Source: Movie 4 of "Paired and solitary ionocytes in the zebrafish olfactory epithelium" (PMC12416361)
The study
The authors use gene expression data, in situ hybridisation, live imaging and electron microscopy to characterise ionocytes (mitochondria-rich, ion-transporting cells) in the zebrafish olfactory epithelium, and ask how they develop.

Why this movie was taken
It follows ionocyte development live in a transgenic larva, Tg(dld:hist2h2l-EGFP), from 3 days post-fertilisation. EGFP fused to a histone reports expression of the Notch ligand gene dld and marks nuclei. The single channel appears in inverted grey, so darker means more EGFP. The field includes an olfactory pit and a neuromast (lateral line sense organ), not labelled in the frames. The larva was anaesthetised, mounted in agarose and filmed on a spinning disk confocal at 28.5 °C; no drug treatment is mentioned. Coloured dots were added by the authors to mark cells they followed; the caption mentions cyan, yellow and red, and colours may be reused for different cells. The printed clock runs from 79 to 94 h, presumably hours post-fertilisation. Frame interval not stated. Scale bar 5 µm according to the caption.

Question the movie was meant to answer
Where and when do the marked cells appear in the two organs, and how do they behave over time?

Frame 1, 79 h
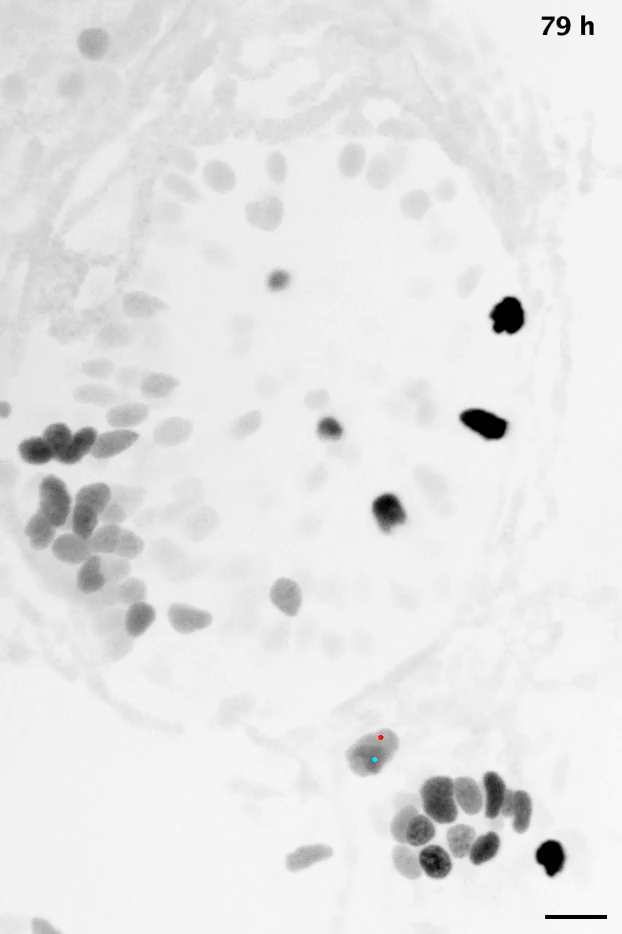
The larval nose is an open pit lined by sensory neurons, ciliated and supporting cells, and scattered ionocytes, which in other epithelia use abundant mitochondria and ion pumps to adjust the salt environment at the surface. The neuromast beside it houses mechanosensory hair cells among support cells. Work on the lateral line shows that neuromast ionocytes come from skin cells that enter as pairs, with Notch signalling making the two partners different. The movie asks whether olfactory ionocytes arise in a similar way. The reporter shows which cells express the Notch ligand gene dld, but histone-EGFP is stable, so a dark nucleus may reflect past as well as current expression.

At 79 h both organs are already formed, and dld reporter levels differ widely between cells. In the pit, a group of moderately labelled nuclei crowds one margin, possibly neurons or their progenitors, while a few very strongly labelled nuclei lie isolated elsewhere, a spacing that would suit ionocytes. The neuromast is a compact cluster of labelled nuclei with one intense nucleus at its edge. The two dotted nuclei, weakly labelled and overlapping, lie just outside it toward the pit. They are probably a young pair, perhaps sisters, but no division has been seen.

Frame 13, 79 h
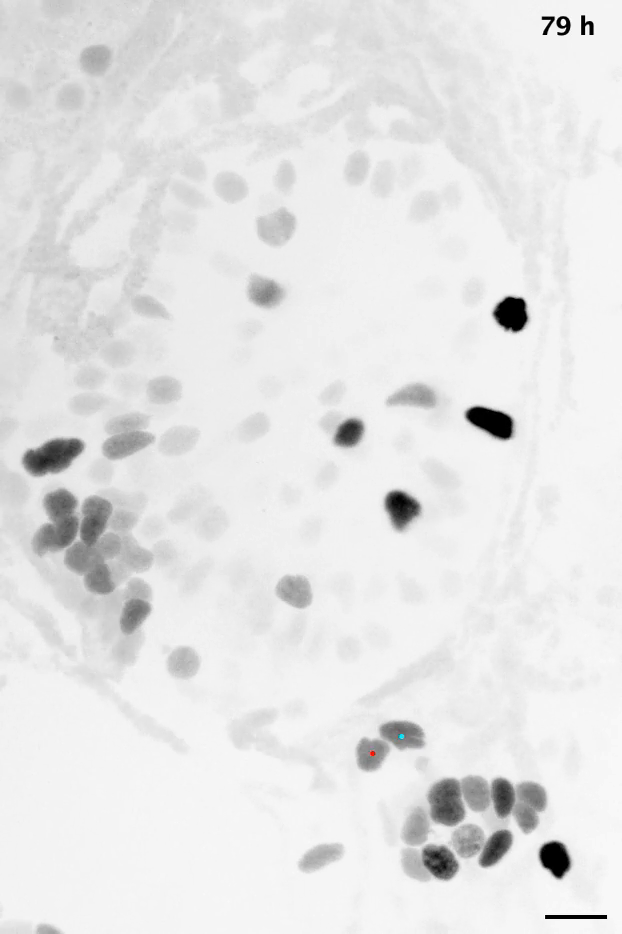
The dotted pair beside the neuromast is rearranging. In under an hour of clock time the two cells exchange places, so that the red-marked cell ends up on the side where the cyan-marked one had been. They then pull apart but stay in contact. The cyan-marked nucleus becomes lobed and elongated while its partner stays compact, so they are probably squeezing actively past each other. In other neuromasts, sister hair cells invert by turning up to 180° around each other (PMC10259515), and this pair may be doing something similar, although it has not yet entered the organ.

The neuromast loses a cell. One mottled nucleus in its cluster condenses, then breaks within about 20 minutes into several small bodies, which drift along the organ's edge toward the pit and fade. Fragmentation without daughters points to cell death and clearance, although no death marker is present.

In the pit, a weakly labelled nucleus emerges near the intense ones and stretches into a crescent. It may be switching on dld or moving into the imaged volume. Another nucleus leaves the crowded margin and rounds up as it moves outward, without dividing.

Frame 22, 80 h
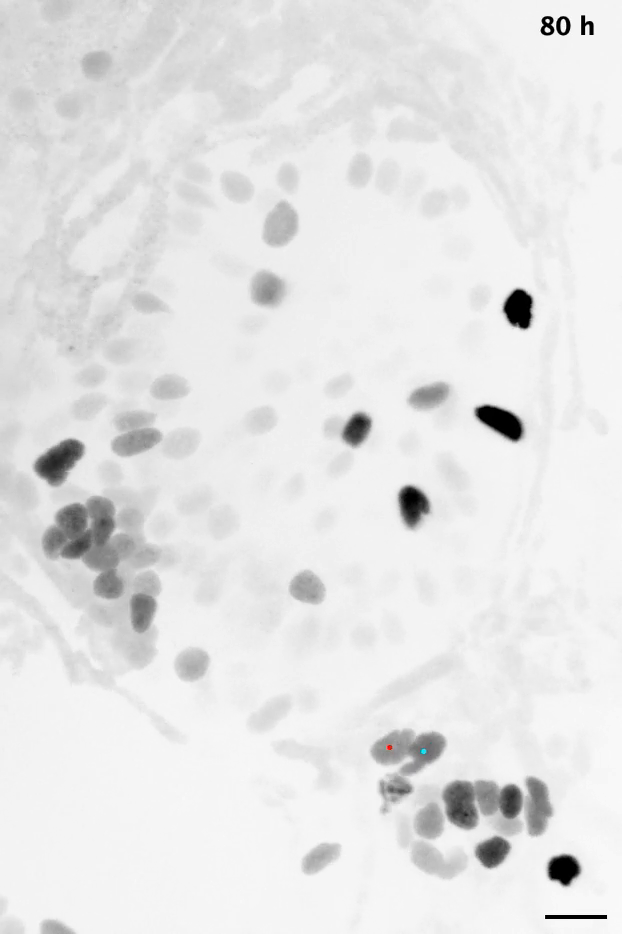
The neuromast loses two more nuclei. First a pale, mottled nucleus near its centre clumps to a fraction of its size and, about five minutes later, is gone except for tiny bodies. Then a strongly labelled nucleus on the organ's side away from the pit, already coarse in texture, becomes lumpy and then compact. It next appears outside the cluster and travels along the organ's flank, and by 80 h it lies mottled and broken-looking beside the dotted pair. No mitotic plate or separating daughters appear, so death is more likely than division. The travel suggests that a phagocyte, perhaps a macrophage, is carrying the remains, although an unlabelled carrier would be invisible.

The dotted cells keep their order and contact. The cyan-marked nucleus bends and sends a lobe toward the neuromast, probably as its cell squeezes through a tight space, but neither cell has entered.

In the pit, the crescent nucleus becomes oval, while the intensely labelled cells hold their places, as settled epithelial cells would.

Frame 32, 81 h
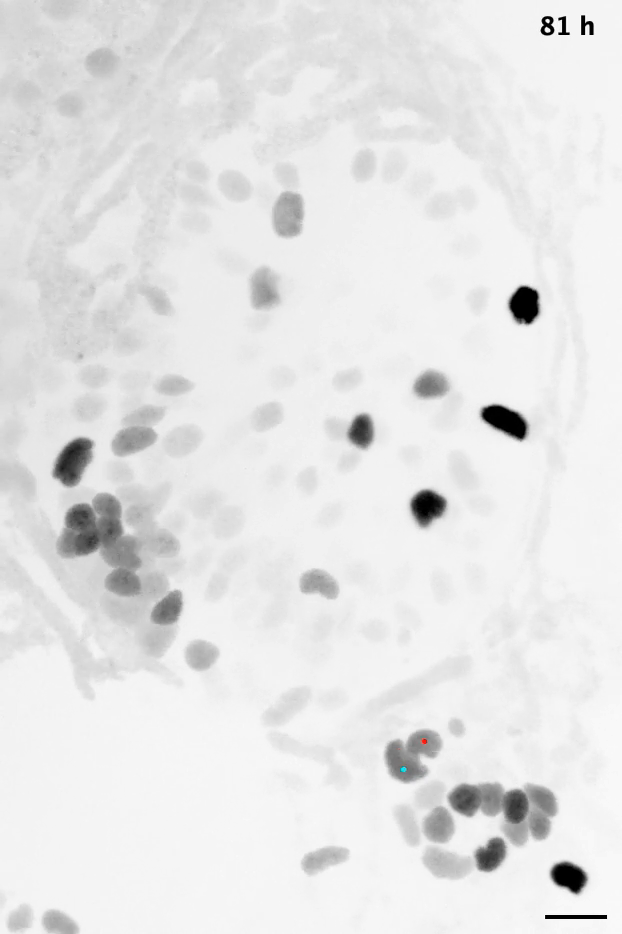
The dotted pair turns around each other again, in the opposite sense, so the earlier swap was not a final placement. The two nuclei first overlap. The cyan-marked one then passes on the neuromast-facing side, and by 81 h it lies on the other side of its partner along the organ's edge, curved around it and no farther from the organ. Contact persists, and repeated inversion suggests the cells keep exchanging positions actively, perhaps while Notch signalling sorts their fates, though this reporter cannot show that. Neither has entered the organ.

The broken nucleus moves to the pair's far side and splits into small fragments, which dwindle to one faint body. This strengthens the case for death and clearance, probably with a phagocyte digesting the remains.

The neuromast probably loses yet another nucleus. One of two overlapping coarse nuclei rounds up, collapses within about five minutes into a very dense body, and in the next frame a dense rod of similar size lies outside the organ against the dotted pair, before it too is gone. The rod is probably the same nucleus, expelled or carried off. No daughters appear, so death is likelier than mitosis.

In the pit, one isolated nucleus bends into a bean shape, while the intensely labelled cells largely hold their places.

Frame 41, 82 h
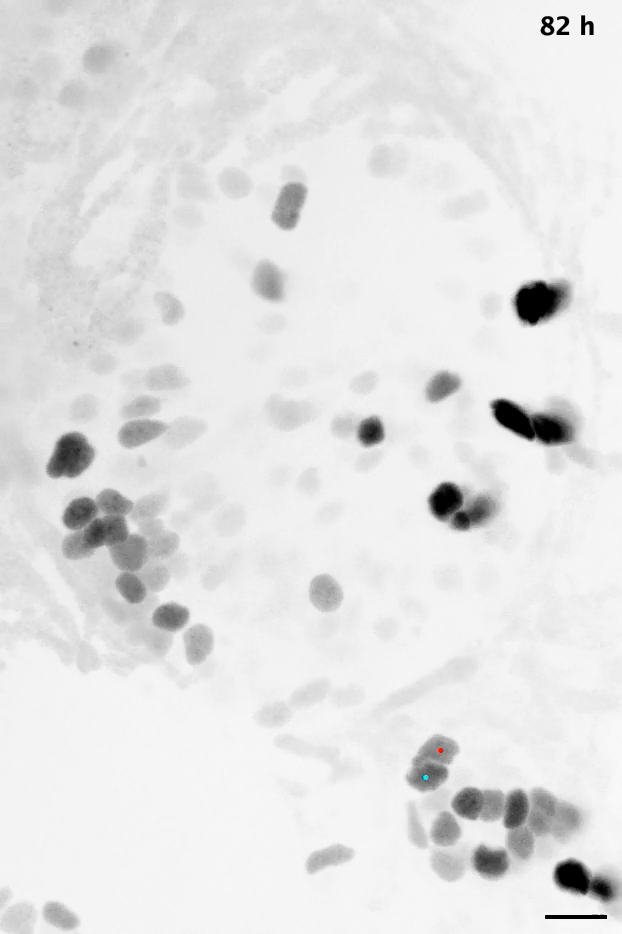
The dotted pair settles from its coil into a line and edges toward the neuromast, with the cyan-marked cell leading on the organ's side. That nucleus has uncurled from around its partner into a compact oval lying across the pair's axis, and the order stays stable after the early turn. The cells remain in contact and outside the cluster, so this looks like an approach to entry, probably powered by their own movement. The cyan-marked nucleus is slightly darker than its partner, as it has been since 79 h.

The faint fragment beside them fades away, consistent with completed digestion, though drifting out of the imaged volume would look the same.

In the pit, dld reporter is rising in selected cells. A nucleus at the margin farthest from the neuromast, weak at 79 h, now carries about four times as much signal, while a nearby isolated nucleus is unchanged, so expression has probably switched on there. A faint nucleus also emerges at the outer margin beside an intense rod-shaped one. The bean-shaped nucleus rounds up and stays single, so its bending was not a prelude to division. The doubled intense nuclei at 82 h are not dividing: all shift in the same direction at once, as when the larva twitches during a stack.

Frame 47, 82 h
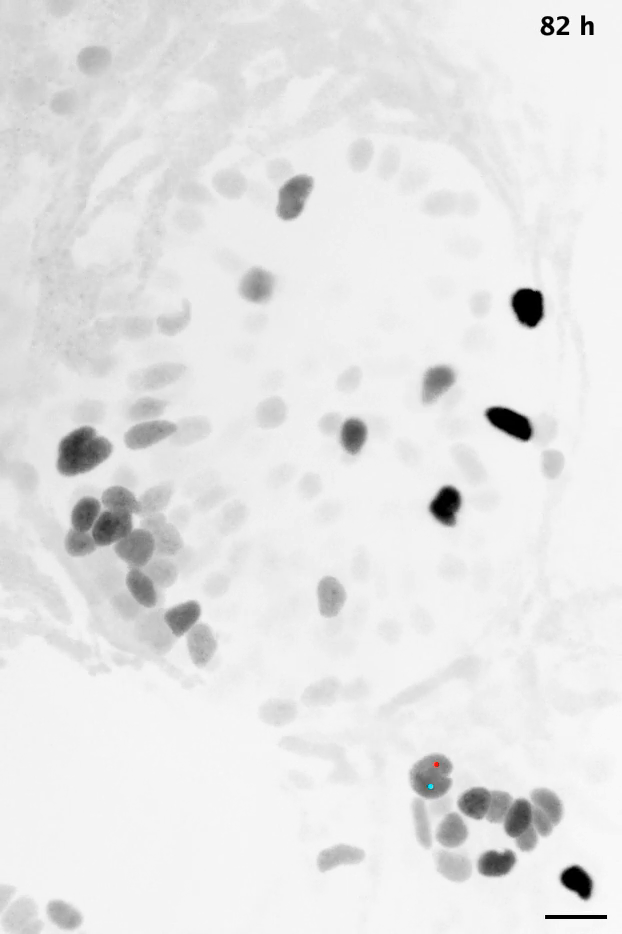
The dotted pair draws together and presses closer to the neuromast, still outside it. The two nuclei go from a slanted line to a compact, partly overlapping pair with a cleft on one side. Their order holds, with the cyan-marked cell leading, and the gap to the slender nucleus at the organ's edge narrows. Since the neuromast cells barely shift, the pair is probably advancing by its own movement. The overlap could also be the start of another turn, but no exchange has happened. Neither nucleus condenses or divides. The cyan-marked one remains modestly darker; in other neuromasts, precursor partners inherit or acquire unequal dld reporter after their division (PMC11528218), but overlap and depth make this small difference uncertain.

In the pit, the intensely labelled nuclei are single again, which supports the twitch explanation. They stay in place, as expected of established cells carrying stable histone-EGFP. Two changes point instead to new dld expression. At the outer margin, the faint nucleus beside the intense rod strengthens by about half, with a second, fainter one next to it. At the margin farthest from the neuromast, the nucleus that was weak at 79 h keeps darkening. Several moderately labelled nuclei change outline, probably as neighbouring cells deform them.

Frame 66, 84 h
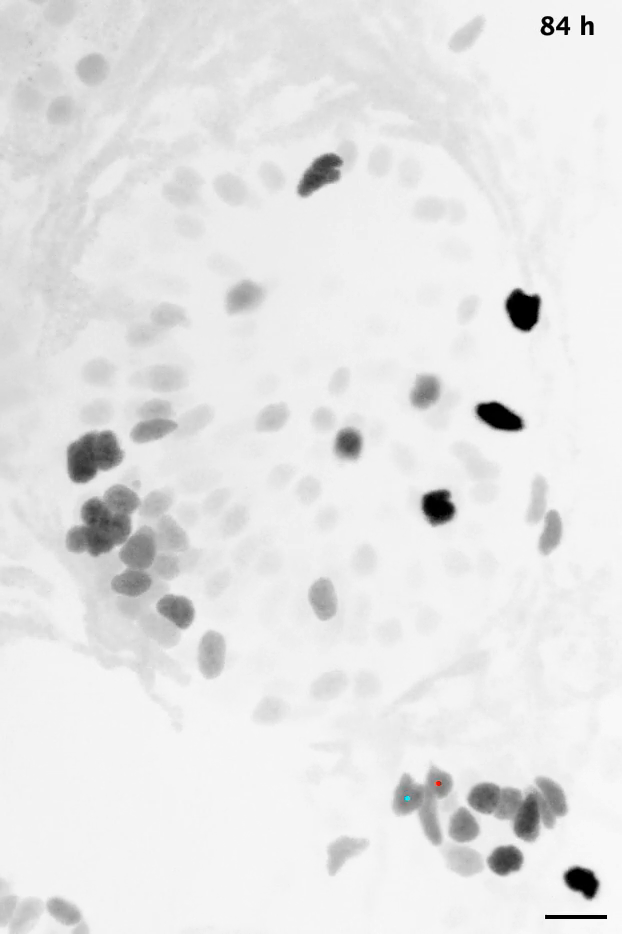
The dotted pair has turned partway again beside the neuromast, by about 50°. The cyan-marked cell swings to the far side while its red-marked partner moves toward the organ, so the order that looked settled earlier was temporary. The cyan-marked nucleus becomes angular and the slender nucleus at the organ's edge now abuts the pair, perhaps as cells squeeze past one another. That slender nucleus, barely labelled at 79 h, is darkening steadily. The red-marked cell is now better placed to enter first, but neither has joined the cluster, and their reporter levels are close.

At the pit's outer margin, two weakly labelled nuclei travel together along the edge in the neuromast's direction, past the intense cells, quickly at first and then slowing. Both elongate, and the leading one darkens more, probably through new dld expression, since its total signal roughly doubles. A moving, unequal pair would fit young olfactory ionocyte precursors, but their identity and origin are unproven.

At the margin farthest from the neuromast, the darkening nucleus stretches, creases and slides outward, while its total signal grows by about half. Compaction cannot add signal, so dld reporter is accumulating as the cell squeezes between neighbours, and it now approaches the intense class.

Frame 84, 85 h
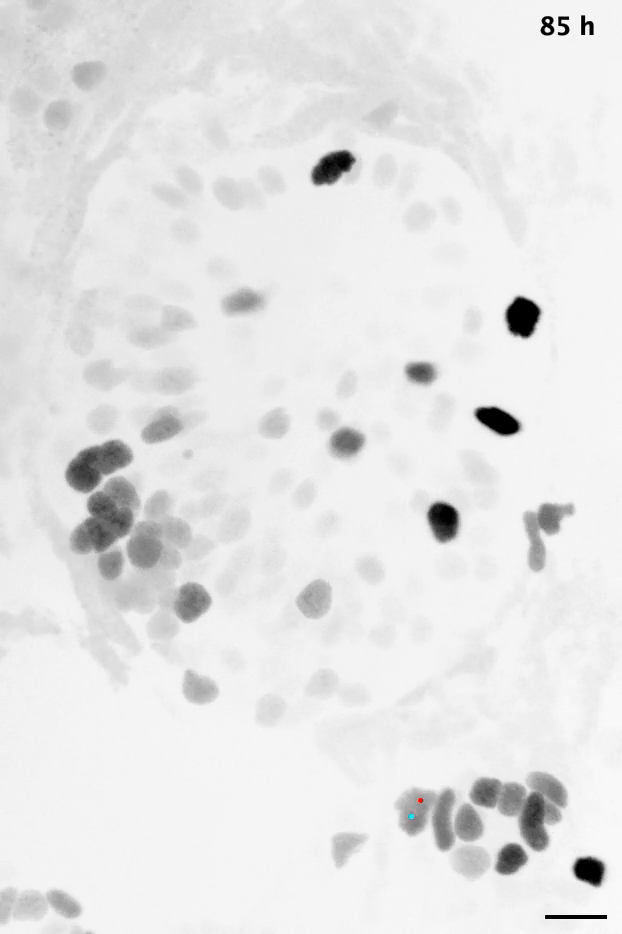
The pair at the pit's outer margin now does what the neuromast pair has been doing: the two cells exchange places. The darker, leading cell first draws level with its paler partner and stays beside it for most of the interval. Then, in a quick final step, the paler nucleus stretches past it, pinched at the waist, while the darker one sends a lobe outward from the pit. These shapes suggest nuclei deformed as both cells squeeze past each other in contact. Their travel along the margin has largely stalled, so it may have ended in rearrangement. Paired inversion and unequal dld reporter strengthen the idea of olfactory ionocyte precursors, though it remains unproven.

The dotted pair pivots, separates slightly, then overlaps again, now lying along the neuromast's edge. The slender nucleus thickens and stands between them and the cluster, so the red-marked cell has lost its lead and neither has entered. The slender nucleus is no newcomer: it has lain at the organ's edge since 79 h, barely labelled then and roughly ten times darker now. An organ cell has therefore probably switched on dld. In other neuromasts dld marks proliferating hair-cell progenitors (PMC6363392), so this may be one.

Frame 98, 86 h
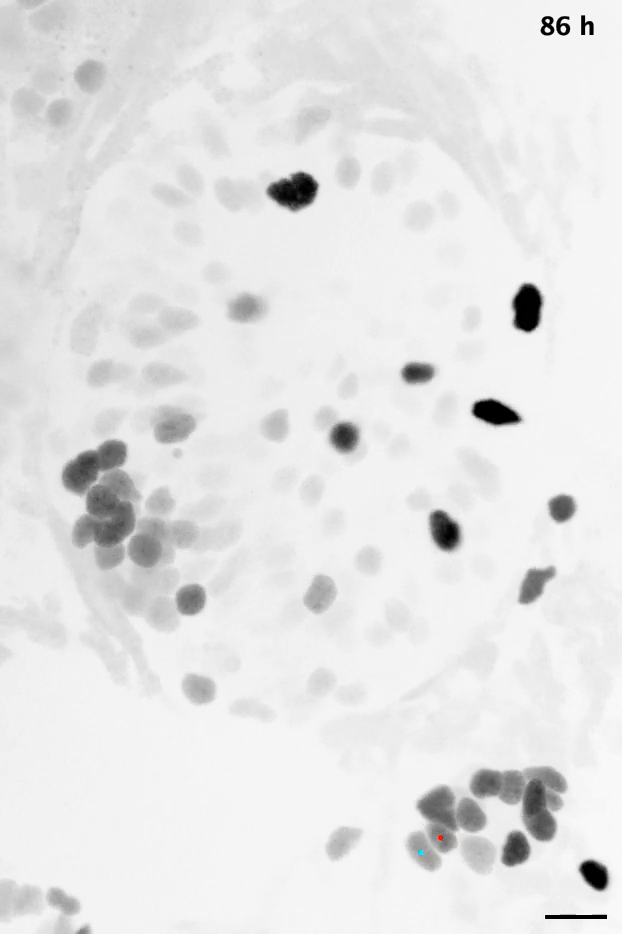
The dotted pair slips along the neuromast's edge and reaches its wall. The slender nucleus that stood in the way shortens, broadens into a wedge and ends up to one side, clearing a path. The red-marked cell now sits between it and the organ's palest nucleus, with the cyan-marked cell still outside. This looks like the start of entry, probably as neighbours yield to a squeezing cell. The red-marked nucleus now looks darker than its partner, the reverse of their small difference before 84 h, so compaction, depth or overlap is a likelier explanation than a fixed inequality in dld reporter.

At the pit margin, the exchanged pair pulls apart early and then holds its spacing. The outer nucleus rounds up while its partner stays angular and darkens, so both now carry clear reporter. Contact may persist through unlabelled cytoplasm.

One coarse-textured intense nucleus slides along the pit lining, mostly late, past stationary neighbours. It is the nucleus that was weak at 79 h and has darkened about tenfold since, so the newest strongly labelled cell is also the motile one, while the long-established intense cells stay put.

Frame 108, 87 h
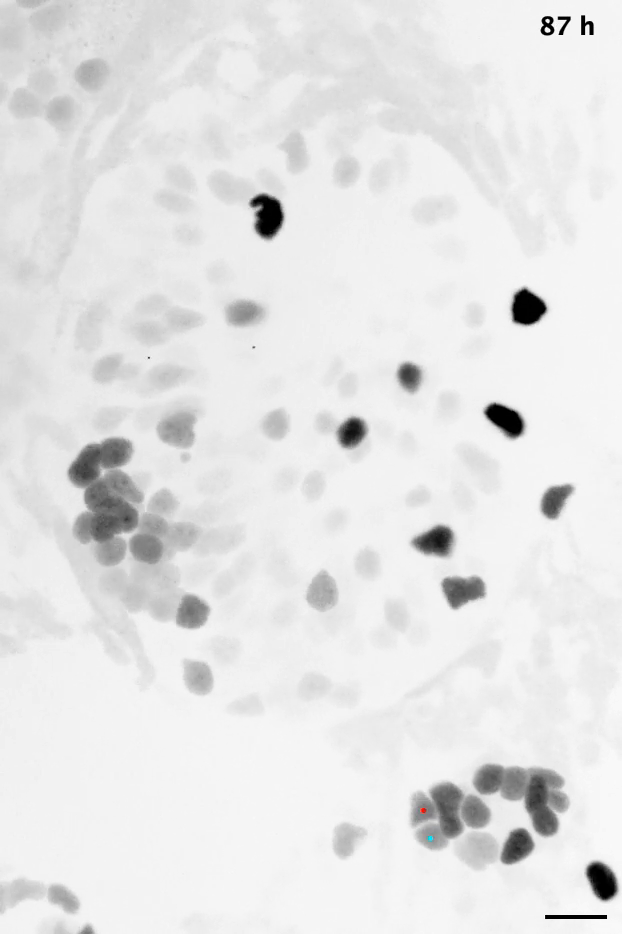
The pit-margin pair splits, and one cell appears to move into the olfactory epithelium. The nucleus nearer the neuromast stays put at first, then steadily travels inward by about two nuclear diameters, ending lobed beside an intensely labelled cell that has itself become angular. Its partner stays at the margin and tapers. The cell is probably squeezing between epithelial cells, although in a projection it could be passing above or below them. The widening gap makes lasting contact less likely; if these are olfactory ionocyte precursors, they may integrate one at a time.

The dotted pair pivots again at the neuromast's wall. The red-marked cell is displaced outward along the pit-facing flank, while the cyan-marked cell tucks in beside the palest nucleus, so entry remains incomplete. Both nuclei are pale. The red-marked one is still slightly darker, but it lies against a dark organ nucleus, so this gives no firm sign that their fates have separated.

The coarse-textured intense cell keeps moving along the pit lining, its nucleus bending into a hook without dividing or fragmenting, which favours active squeezing over death.

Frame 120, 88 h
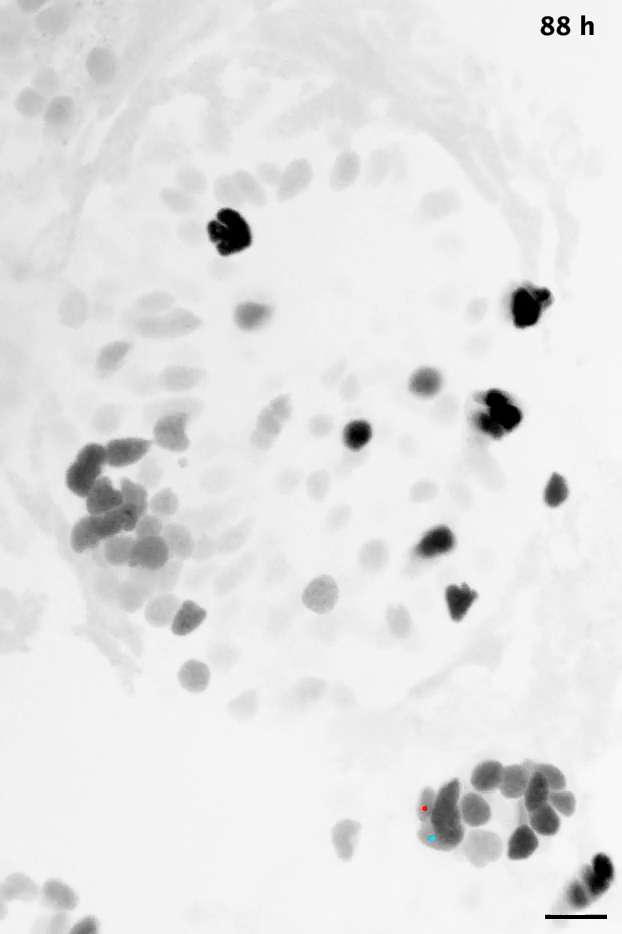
The dotted pair is flattening against the neuromast without exchanging places. After drawing together, the two nuclei end as thin overlapping profiles along the organ's edge, with the cyan-marked one partly overlapping the organ's dark edge nucleus. That nucleus, the former wedge, lengthens into one tall, teardrop-shaped body that separates the pair from the rest of the cluster. The pair may be wedging under or between organ cells, but entry remains unproven.

The coarse-textured intense cell crawls steadily along the pit lining, its nucleus extending blunt lobes in the direction of travel. A soft nucleus pushed through narrow gaps would deform this way, and continued movement as one body argues against death.

The cell that moved inward from the pit margin has stalled beside its intense neighbour, becoming arrow-shaped and darker, which suits compaction more than rising dld expression, since its total signal barely changes. Its former partner also darkens slightly at the margin.

Another intense nucleus suddenly looks broken up at 88 h, but other nuclei are doubled in that frame, so a twitch is likelier than death or division.

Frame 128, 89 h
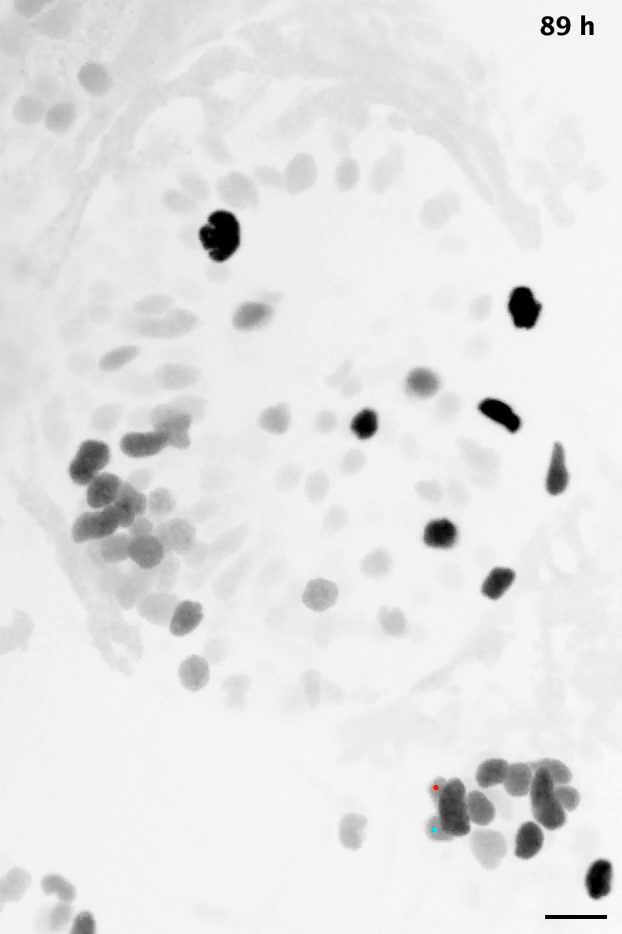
The cell that had moved inward from the pit margin turns back, so its earlier move was not yet settled integration. Its arrow-shaped nucleus waits briefly, stretches, then shifts more than a nuclear length toward the margin, drawing in a thin trailing tail before slowing as a compact oval. This fits a cell pulling its nucleus through a tight gap, perhaps while exploring for a place. The nucleus paled when stretched and darkened again when compact, so part of its earlier darkening was probably compaction rather than new dld expression. Its former partner stays at the margin, tapering away from the neuromast.

The intense nucleus that looked broken is now one smooth rod, supporting a twitch over death or division.

The dotted pair keeps its order but spreads along the neuromast's edge, the red-marked cell sliding toward the pit. Both nuclei are partly hidden by the organ's single dark edge nucleus, now block-like. They are probably wedged against or beneath organ cells, but entry remains unproven.

